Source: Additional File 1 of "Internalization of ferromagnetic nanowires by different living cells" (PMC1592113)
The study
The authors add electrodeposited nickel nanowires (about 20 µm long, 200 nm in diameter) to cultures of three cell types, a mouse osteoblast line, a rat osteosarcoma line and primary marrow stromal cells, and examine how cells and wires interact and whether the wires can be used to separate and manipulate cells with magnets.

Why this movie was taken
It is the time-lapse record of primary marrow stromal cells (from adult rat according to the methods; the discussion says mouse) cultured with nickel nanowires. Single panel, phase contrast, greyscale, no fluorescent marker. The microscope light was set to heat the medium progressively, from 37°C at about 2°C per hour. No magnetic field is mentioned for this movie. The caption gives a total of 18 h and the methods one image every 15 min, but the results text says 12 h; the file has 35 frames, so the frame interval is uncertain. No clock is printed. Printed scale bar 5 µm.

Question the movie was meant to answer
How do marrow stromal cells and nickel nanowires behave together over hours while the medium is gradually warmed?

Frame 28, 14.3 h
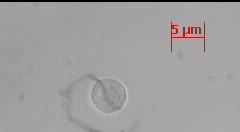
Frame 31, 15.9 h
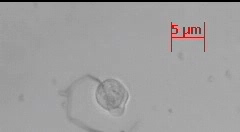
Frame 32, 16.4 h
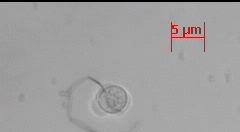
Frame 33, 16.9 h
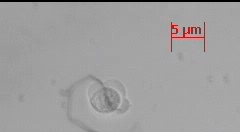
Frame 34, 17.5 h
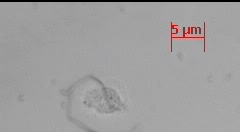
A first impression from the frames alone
The late blebs may be one lifted membrane envelope with a condensed cell body moving inside it. Seen: at 15.4 h the cell fills a smooth circle. By 15.9-16.4 h the granular body is about 15-16% narrower, which is roughly 40% less volume if both are spheres. At 16.4 h a faint doubled contour lies outside it. At 16.9 h the two clear lobes together trace much of one arc, notched where the wire enters. By eye this arc is close to or slightly larger than the original cell outline and stays near the cell's earlier position, while the body sits off-centre toward the loop. Inference: instead of separate blebs arising at different sites, the plasma membrane may have detached over much of the surface and kept most of the old volume as clear fluid. The cytoplasm would have contracted into a compact core. The quarter-diameter body shift at 16.9 h would then be movement inside the envelope, and need not be sliding along the wire. The notes treat the lobes as separate blebs and the shift as sliding. A contracting actomyosin or coagulating cytoplasmic gel could do this.

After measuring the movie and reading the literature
Dying cell shrinks and grows shifting clear lobes
In one filmed cell stuck to a nickel wire in warming medium, the body shrank and clear lobes appeared in different places from image to image, which fits the ordinary surface bubbling of a dying cell better than a membrane sac staying where the old cell edge was, though a loose sac cannot be ruled out.

This is one cell, seen in three lobe-bearing frames about half an hour apart, without a membrane label. Whether the lobes are one sheet or several blebs cannot be settled from it, and one of my tests turned out weaker than I first thought.

A marrow stromal cell attached to a bent nickel wire is filmed while the medium warms. Near the end it turns from a smooth sphere into a granular core with clear lobes, then falls apart. The first reader proposed one membrane envelope lifted off over much of the surface, with the core moving inside.

The contraction is real. The radius falls from 17.3 px to 14.7 at frame 32 and 13.7 at frame 33, about 39% and then 50% of the volume if spherical. The lobes are real. The core shifts a quarter of its diameter, mostly across the wire, so sliding along the wire is not supported.

The geometry is ambiguous. In a first fit the two upper lobes missed a common circle by 1.08 px, against at most 0.30 in four intact frames. Varying the arcs and smoothing gives 0.47-1.13 px, while 120 intact-cell fits have median 0.21 but a worst value of 1.07. Away from the wire, the lobes loosely share a circle 2.3-2.7 px larger than the intact rim. They do not retrace the old outline: the left lobe lies 2.7-4.0 px outside it, and only the right lobe's shoulder falls on it.

The stronger evidence is timing. At frame 32 the core has left the top of the old outline, and no rim is seen there. Adding 30% of the next frame's lobe signal would have exceeded all 133 blank placements. An envelope staying at the old outline should have shown; a fainter one, or one tight to the core, would not. The lobes lie at lower right, then lower left, then the top. Local blebs at changing sites explain this most simply, at about 77%. A loose sheet pinned by the wire keeps about 15%.

In the paper's other movie, one of three cells followed shows a clear lobe, once, at the frame edge; the two central cells do not. Its caption gives physiological conditions, so heat may not be required. Cause is untested in either movie.

The source reports heat-induced death but I found no passage on blebs, and none of the four figures opened shows them. Shrinkage with membrane detachment and blebbing is known, as is blebbing before lysis. What is left is one more example.

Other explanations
1) Fixed lifted envelope holding the old outline from f31 on. For: right-lobe shoulder on the old outline. Against: no membrane seen at the top in f32; left and small lobes outside the old rim. About 4%.

2) One loose envelope, detached over most of the surface and pinned by the wire, with fluid moving from side to side. For: the upper lobes flank the wire and, away from it, loosely share a circle 2.3-2.7 px larger than the intact rim; the f32 crescents could be parts of one sheet. Against: no continuous rim joining the lobes is seen, and the lobes meet at notches; neither point excludes a sheet pressed against the body. About 15%.

3) Focus, phase halo or compression explain the lobes. For: the f32 right crescent may include halo, and the faint f34 rim may be residue. Against: the f33 lobe site was blank in f32, so those lobes are not residue. About 4%.

Body shift: sliding along the wire is not supported (6.6 px across, 1.6 px along), but reshaping of the body, flow or bleb growth explain it as well as motion inside a sac.

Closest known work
Nearest: PMC4395349 (opened, passages). HeLa cells in hyperosmotic cryoprotectant shrink, the membrane separates from the cortex and blebs form; it also mentions large stationary blebs in apoptosis or necrosis. Same: shrinkage with membrane detachment and blebs. Differs: osmotic trigger, minutes, stains, no wire.

PMC5216131 (opened, passages): macrophages bleb, then balloon in secondary necrosis. Differs in trigger and cell type.

PMC4111512 (opened, passages): rounding, cytoskeletal collapse and late blebbing before membrane rupture. Differs: bacterial toxin.

PMC3332049 (opened, passages): 45°C melanoma cells; describes a late blebbing, shrunken stage of apoptosis.

PMC3930703 (opened, passages): 43°C causes rounding, shrinkage and actin disorganisation.

PMC1592113 (opened): source; reports the death only.

PMC6586354 was opened without matching passages; PMC5709380 was seen only as an abstract opening.

Left as new: only this one example on a wire, with no new mechanism shown.

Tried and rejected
- My first statement that the reader's refutation test (no common circle) was met is withdrawn: the misfit depends on the arcs chosen (0.47-1.13 px), and the worst of 120 control fits reaches 1.07.
- BIC prefers two circles in the controls too (11-67, against 108 in f33), so it does not decide. The control edge is an intact dark cell border, not a pale lobe.
- Left-lobe fit by steepest gradient (rms 1.58) mixed edges and was dropped; its bootstrap radius on the bright rim ran from 8.8 to 37 px.
- The 7-px gap mask in f32 is too small alone; the 38-41 px masks carry that test. The f32 value of -1.2 is at the low end of the blank placements (-1.21), as a halo gradient would give.
- Circle fits to the edge cell of Additional File 2 were unstable; its faint lower arc may be a second membrane or compression residue.
- Heat as the necessary cause: that edge cell has a clear lobe in a movie captioned as physiological, which counts against it.

